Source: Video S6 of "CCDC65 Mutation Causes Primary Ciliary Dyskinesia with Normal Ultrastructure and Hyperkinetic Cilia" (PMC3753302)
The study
The authors search for the genetic cause of disease in a person with primary ciliary dyskinesia, and study CCDC65, the human counterpart of the Chlamydomonas nexin-dynein regulatory complex protein DRC2, in patient nasal cells and in cultured human airway cells in which it is silenced.

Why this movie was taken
Primary human tracheobronchial epithelial cells (hTEC) from healthy lung donors were transduced with lentivirus carrying a CCDC65-specific shRNA (which of the sequences is not stated), selected with puromycin and differentiated at an air-liquid interface. They were scraped from the filter as clusters so that cilia could be seen from the side. Single-panel, phase-contrast, high-speed video-microscopy at 37°C, in greyscale, with no fluorescent marker. Playback is slowed; the capture rate and slowing factor for this movie are not stated. No clock or scale bar is printed. A companion movie shows non-targeted shRNA control cells at reduced speed.

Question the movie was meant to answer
How do the cilia on CCDC65 shRNA-treated cells move, in stroke shape, extent and regularity?

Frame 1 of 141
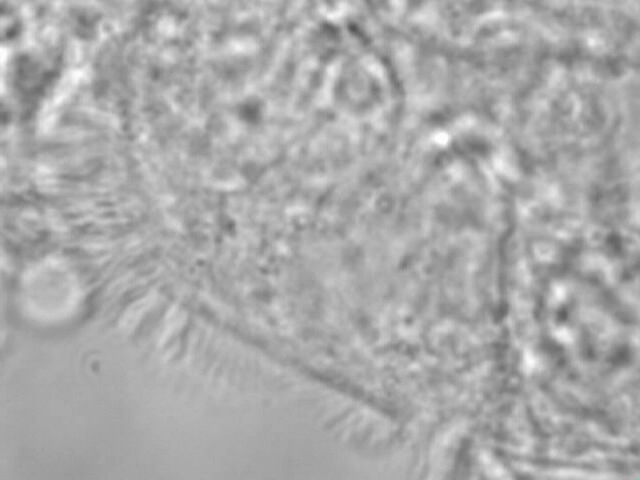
These are human airway epithelial cells seen from the side, with multiciliated cells along the free edge of a scraped cluster turning their apical surfaces toward the medium. Each motile cilium is built on a 9+2 axoneme: dynein arms use ATP to slide neighbouring microtubule doublets, and links between the doublets help convert sliding into bending. In healthy airways this gives a fast, nearly planar beat, with a reaching effective stroke and a curled recovery stroke, coordinated among neighbours to move mucus. CCDC65, like its Chlamydomonas counterpart DRC2, belongs to the nexin-dynein regulatory complex, which connects doublets and tunes dynein activity. Silencing it therefore tests whether cilia that still form can bend fully and regularly.

The treated cells have differentiated far enough to build cilia: a dense brush fans out around the curved corner of the cluster, thinner rows continue along the straight apical border, and a small tuft stands at its far end. Many shafts are fairly straight and roughly parallel to their neighbours, so gross loss of cilia is not the defect here. A single instant cannot separate stiff cilia from beating ones caught mid-stroke, and phase contrast does not report how much CCDC65 remains in each cell.

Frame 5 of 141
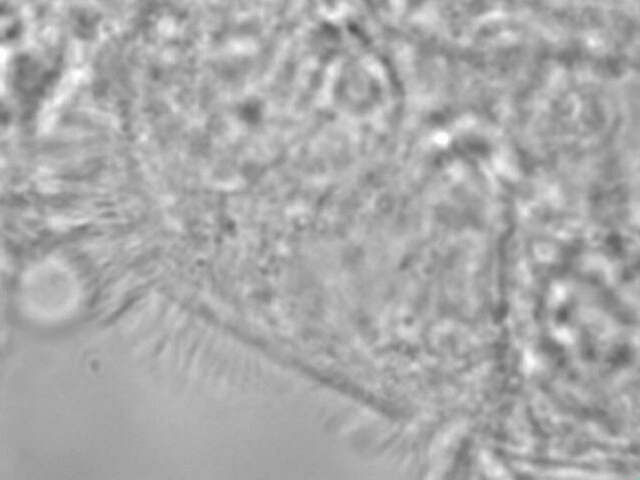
The cilia are beating: within a few frames shafts around the corner of the cluster change position while the cell bodies behind them hold still, so the movement belongs to the axonemes and not to drift of the cluster. This settles the doubt left by the first note, that all the cilia might be immotile. Dynein is therefore still sliding doublets in at least some of these cells.

At the corner, the coarse clumps of shafts separate into finer, nearly parallel ones, and a group beside the round body lines up into a straight, dark bundle. The tuft at the far end of the apical border also rearranges. The shafts shift mostly by tilting slightly, with no deep curl yet visible. That could mean limited bending, as expected if the nexin-dynein links are weakened, but the interval probably covers only part of a cycle. The nearby round body and free particle barely move, too brief a test of fluid transport.

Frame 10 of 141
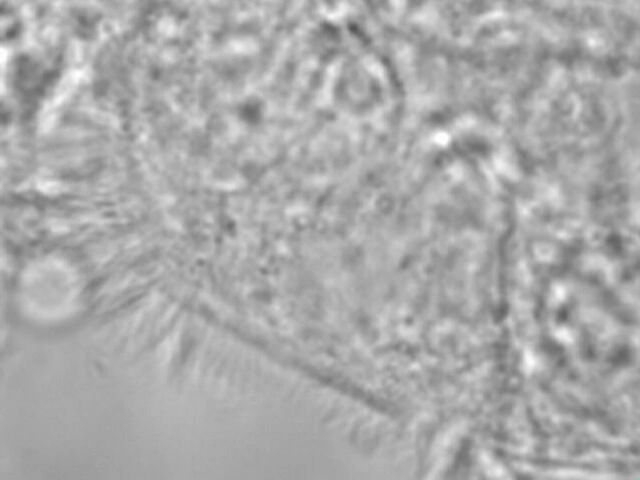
The cilia at the corner are sweeping through a small arc while staying nearly straight. Beside the round body, the dark bundle pivots progressively toward that body and loosens into finer shafts, with its bases fixed at the apical surface. A steady swing in one direction is what dynein-driven bending near the base would produce; strong bending along the length, as in a normal recovery stroke, is not evident so far.

Just around the corner on the straight border, cilia that were evenly spaced bunch late in the interval into a thick clump, while those farther along remain a regular, faint comb. Neighbouring groups are therefore at different positions at the same moment. This could be an ordinary phase lag between neighbours or poor coordination, and only repeated cycles will tell. The far tuft also changes its tilt. The free particle turns and shifts only slightly, so little net fluid movement shows here yet.

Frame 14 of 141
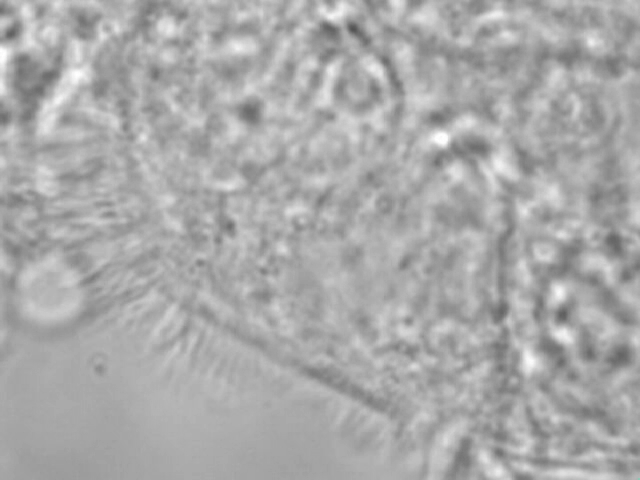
The cilia just around the corner release from their clump and swing toward the corner, so the bunching seen earlier was one phase of motion and not permanent sticking. The clump divides into separate shafts by frame 13, and at frame 14 the darkest of them look bent about halfway along, their outer parts turned toward the corner while the inner parts stay closer to upright. That bend explains much of why they seem to reach less far into the medium. Dynein sliding is therefore probably being turned into some bending along the shaft here and not only into tilting from the base, although overlapping neighbours could exaggerate the hook.

The fan beside the round body also opens into finer, evenly spaced shafts and reaches its strongest lean toward the body; cilia overlap the body's edge, but the body itself hardly moves. In the far tuft, hooked outlines give way to straighter, parallel shafts, so some bending along the length occurs there too. The free particle sharpens but hardly travels, which suggests a change in depth more than directed flow.

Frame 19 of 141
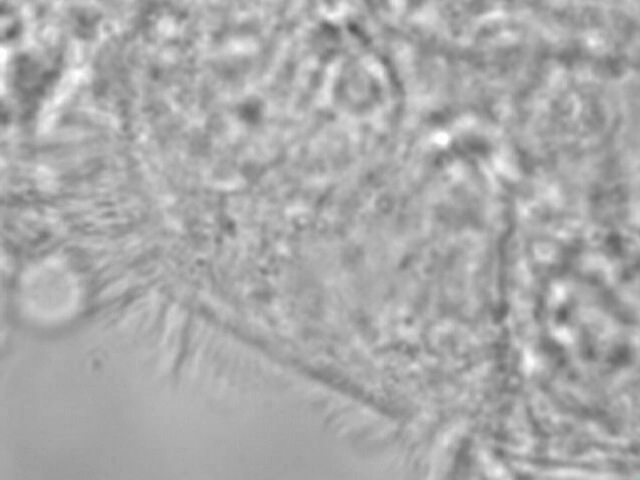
The cilia just around the corner now reverse: the hook they formed while leaning toward the corner persists to about frame 16, then straightens, and by frame 19 they have swung back through upright and gathered into a long, nearly straight, dark bundle that reaches farther into the medium. Their earlier shortening was therefore a reversible phase of the stroke. This bundle tilts farther from the corner than the clump at frame 10 did, so it is a different phase, and the cilia have gone through a bend and its reversal but not yet a demonstrated full cycle. Dynein activity is evidently still switching direction, with a modest swing and a brief mid-shaft bend where a normal recovery stroke would curl deeply.

The far tuft behaves differently: its straight shafts become curved and hooked again. That recurrence strengthens the case for real bending along the length, so stiffness is not uniform across the treated cells. The fan beside the round body also regroups, into coarser strands below its midline. The free particle shifts only slightly, so directed fluid transport is still not apparent.

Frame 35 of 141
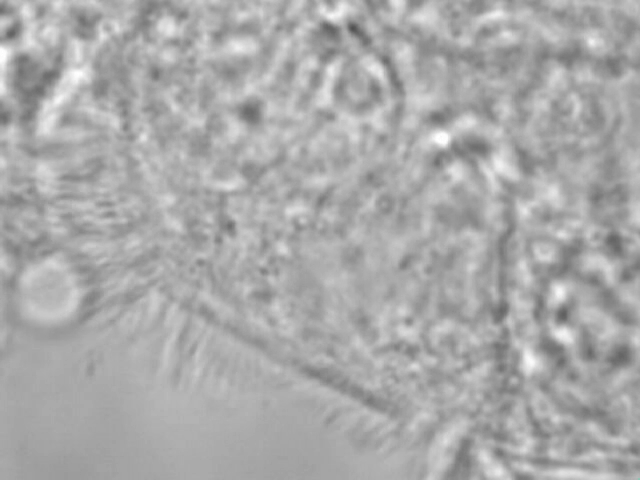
The treated cilia complete one further low-amplitude stroke, and the epithelium itself is essentially unchanged. The cilia just around the corner slant in dark, straight bundles around frames 23 to 26, much as they did near frame 10, bend about halfway along and splay toward the corner near frames 30 and 31, as they did at frame 14, and stand out again as long, nearly straight shafts by frames 34 and 35, as at frame 19. Three postures thus recur in the same order about 15 to 16 frames later, which makes this the likely beat cycle. Their dyneins switch direction in a repeatable sequence, but the bend is brief and confined to part of the shaft, short of the deep curl expected of a normal recovery stroke. That fits weakened coupling of doublet sliding to bending, although the movie cannot show the links themselves.

The far tuft changes from hooked outlines to a straighter, slanted comb, again suggesting that some bending persists there. The round body stays beside the fan, and the free particle only jiggles near its starting position, so this stretch of beating produces no obvious directed transport nearby.

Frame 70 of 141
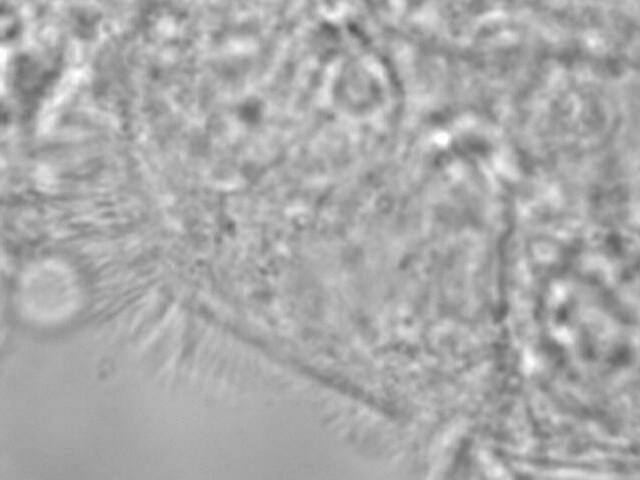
The treated epithelium keeps the same weak beat through about two more cycles, with cell bodies, apical border and ciliary cover unchanged, so the restricted motion is persistent and not a pause. Cilia just around the corner bend and splay toward the corner near frames 45 and 61, about 15 frames apart, and gather into a straighter bundle in between. The timing is therefore fairly steady, although the bundle is darker and more compact on some strokes than others. Dynein is still reversing the sliding direction, but these shafts mostly tilt, with a short-lived bend and no deep curl, as would fit poorly constrained sliding when the nexin-dynein complex is weakened.

The fan beside the round body leans and returns over a slightly longer cycle, about 18 frames, so the two neighbouring groups drift in and out of step. Farther along the border, individual shafts of the fine comb keep the same place throughout, so these cilia are built but essentially still; stronger silencing, immaturity or obstruction could each explain that. Cilia briefly overlap the round body's edge and nudge it very slightly, and the free particle moves about a sixth of a cilium length: local pushing, without evident sustained transport.

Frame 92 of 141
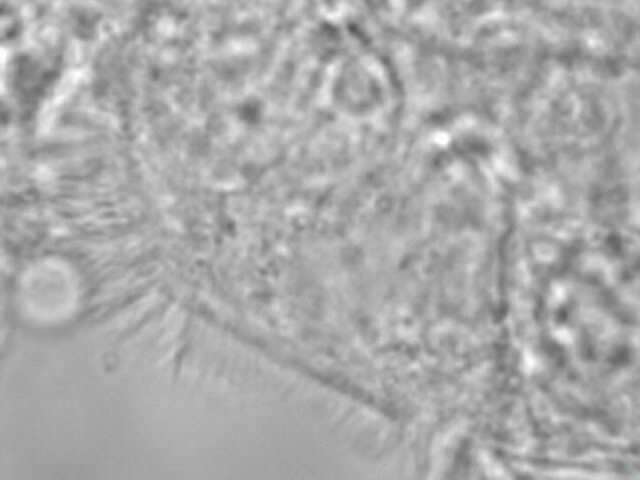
The CCDC65 shRNA-treated epithelium keeps its weak beat, with no sign of recovery or progressive failure: the apical border and ciliary cover are unchanged, and shafts at the corner still tilt through a modest arc without a deep curl. Cilia just around the corner splay toward the corner near frames 75 and 89 and stand in a straighter bundle between them, keeping the 14-to-16-frame cycle of earlier strokes. The dyneins there therefore switch direction fairly regularly, with the clearer fault in how far sliding bends the shaft. That would suit loss of nexin-dynein links better than loss of the motors, but the movie cannot distinguish them directly.

The far tuft still alternates between curved and straighter shafts, while the comb along the middle of the border stays in place, so the differences between regions persist. Cilia again overlap the round body's edge and clear it. The free particle has shifted slightly closer to the corner cilia, too little to show sustained transport.

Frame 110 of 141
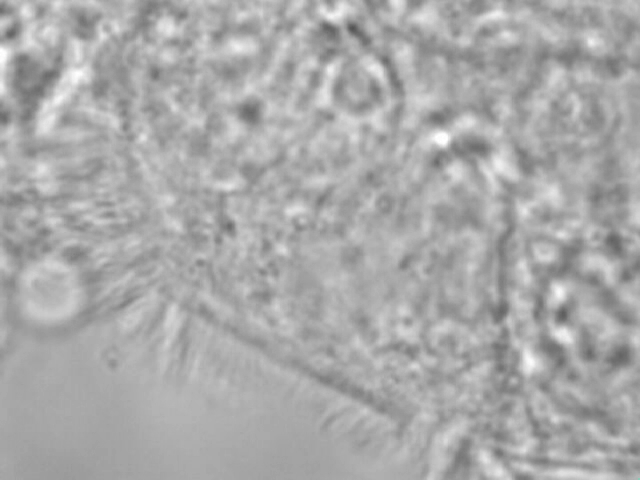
The CCDC65 shRNA-treated epithelium stays in the same state: ciliary cover and the apical border are unchanged, and cilia at the corner still tilt through a modest arc with fixed bases and no deep curl. Dynein therefore still powers reversals without restoring a full stroke, as expected if weakened nexin-dynein links convert sliding into bending poorly, although the links cannot be seen here.

Cilia just around the corner stand in a dark, straight bundle around frames 93 to 97, bend and splay toward the corner near frames 103 to 105, and are back in the upright bundle by frames 109 and 110. That is about 15 frames from one upright phase to the next, the same as on earlier strokes, so the timing of the beat remains regular while its extent stays small.

The far tuft still curves and straightens, whereas the comb along the middle of the border holds its place. Cilia briefly overlap the round body's edge, which then clears, and the free particle stays nearby: local pushing without evident sustained transport.

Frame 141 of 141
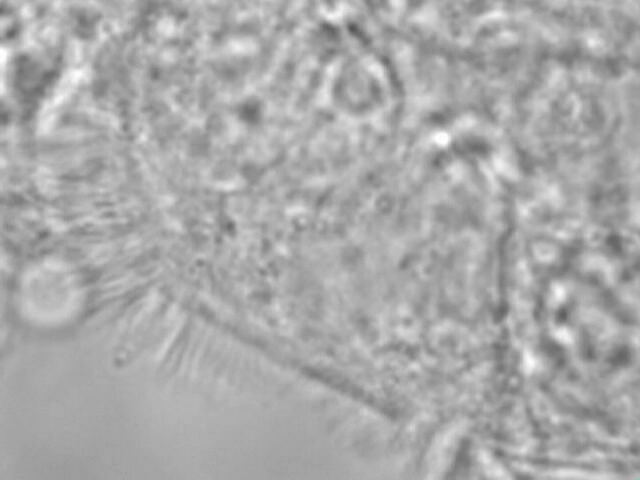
The CCDC65 shRNA-treated cilia keep up their restricted beat to the end, and its timing stays regular. Cilia just around the corner bend and splay toward the corner near frames 120 to 122 and again near frame 136, with straighter bundles around frames 112, 126 to 128 and 140, so each posture still returns about 15 frames later. Dynein switching therefore remains rhythmic here, while the shafts tilt through a modest arc and bend only briefly and partly, as expected if weakened nexin-dynein links limit bending.

The fan beside the round body keeps its own, slower cycle of about 18 frames, and its dark lower bundle is strong on one stroke and weaker on the next, so stroke shape may vary even when timing holds. The far tuft still curves and straightens, its shafts blurring at some phases and sharpening at others, and the mid-border comb stays in place. Cilia overlap the round body's edge and clear it. The free particle creeps a little nearer the corner cilia, leaving it about a third of a cilium length from where it began: slow net displacement, but no sustained transport. Comparison with the control cells is needed to attribute this to silencing.

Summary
Airway cilia beat when dynein slides neighbouring microtubule doublets and structures linking the doublets help turn sliding into bending. CCDC65 belongs to the nexin-dynein regulatory complex, one of those links. In these shRNA-treated cells cilia are built and dynein still works: motion shows by frame 5, shafts around the corner swing, bend and reverse between frames 10 and 19, and beating continues to frame 141 without recovery or failure. Most shafts there tilt through a modest arc, roughly 15 to 20 degrees averaged over a group, with a brief mid-shaft bend toward the corner once per cycle (frames 14, 31, 45 and 122). The far tuft curves more, and the mid-border cilia are essentially still.

The beat is regular within each group but not shared between groups. Cilia just around the corner repeat about every 15 frames, the fan beside the round body about every 18, and the far tuft about every 20, in both halves of the movie. The free particle moved about a third of a cilium length toward the corner cilia by frame 141, which is not effective mucus transport.

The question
Largely answered. The cilia move with a stiff-looking, small-amplitude stroke: tilting, a short partial bend, and little of the reaching and curling of a normal beat. In the companion control movie, cilia curl until they lie almost along the cell surface and then reach out again. Extent varies along the border, from clear beating at the corner to none in the mid-border comb. Timing is regular within a group.

The beat is also quick. The treated and control reduced-speed movies are each slowed by the same factor, about 6.4, relative to their normal-speed versions. Control cilia need about 28 to 42 frames per cycle against 15 to 21 here, so the treated cilia cycle about twice as often. If the normal-speed versions play in real time at 30 frames per second, which is not stated, that is roughly 9 to 13 beats per second against 4.5 to 7. This is one field each, without CCDC65 levels, and out-of-plane bending could be missed.

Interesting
First, the treated cilia combine a small stroke with a fast rhythm. A smaller excursion may take less time to complete, or weakened links may release dynein from a brake; the movie cannot separate these. A patient lacking part of DRC1, another subunit of the complex, had small, stiff strokes but a slower beat than controls (PMC13177200), so speed may depend on the subunit or the culture. Confidence is moderate. Measuring frequency and amplitude of single cilia across many fields, with a rescue construct, would test it.

Second, neighbouring groups run at different rates and the middle comb is still. Silencing or maturity may vary between cells, or weak strokes may generate too little flow to pull neighbours into step. I am fairly sure of the different rates and the stillness, less of the cause. Imaging beating and then staining the same cells for CCDC65 would help.

Third, timing is steadier than stroke shape: bundles are strong on some cycles and weak on others. In Tetrahymena lacking DRC3, waveform and amplitude likewise varied between successive cycles of one cilium (PMC7987202). Confidence is low to moderate, because shafts overlap.

Fourth, the particle's creep toward the cilia does not look like steady flow. In the longer normal-speed version of the same recording it appears to wander back, though it leaves focus. Tracking many beads, before and after stopping the cilia, would settle it.

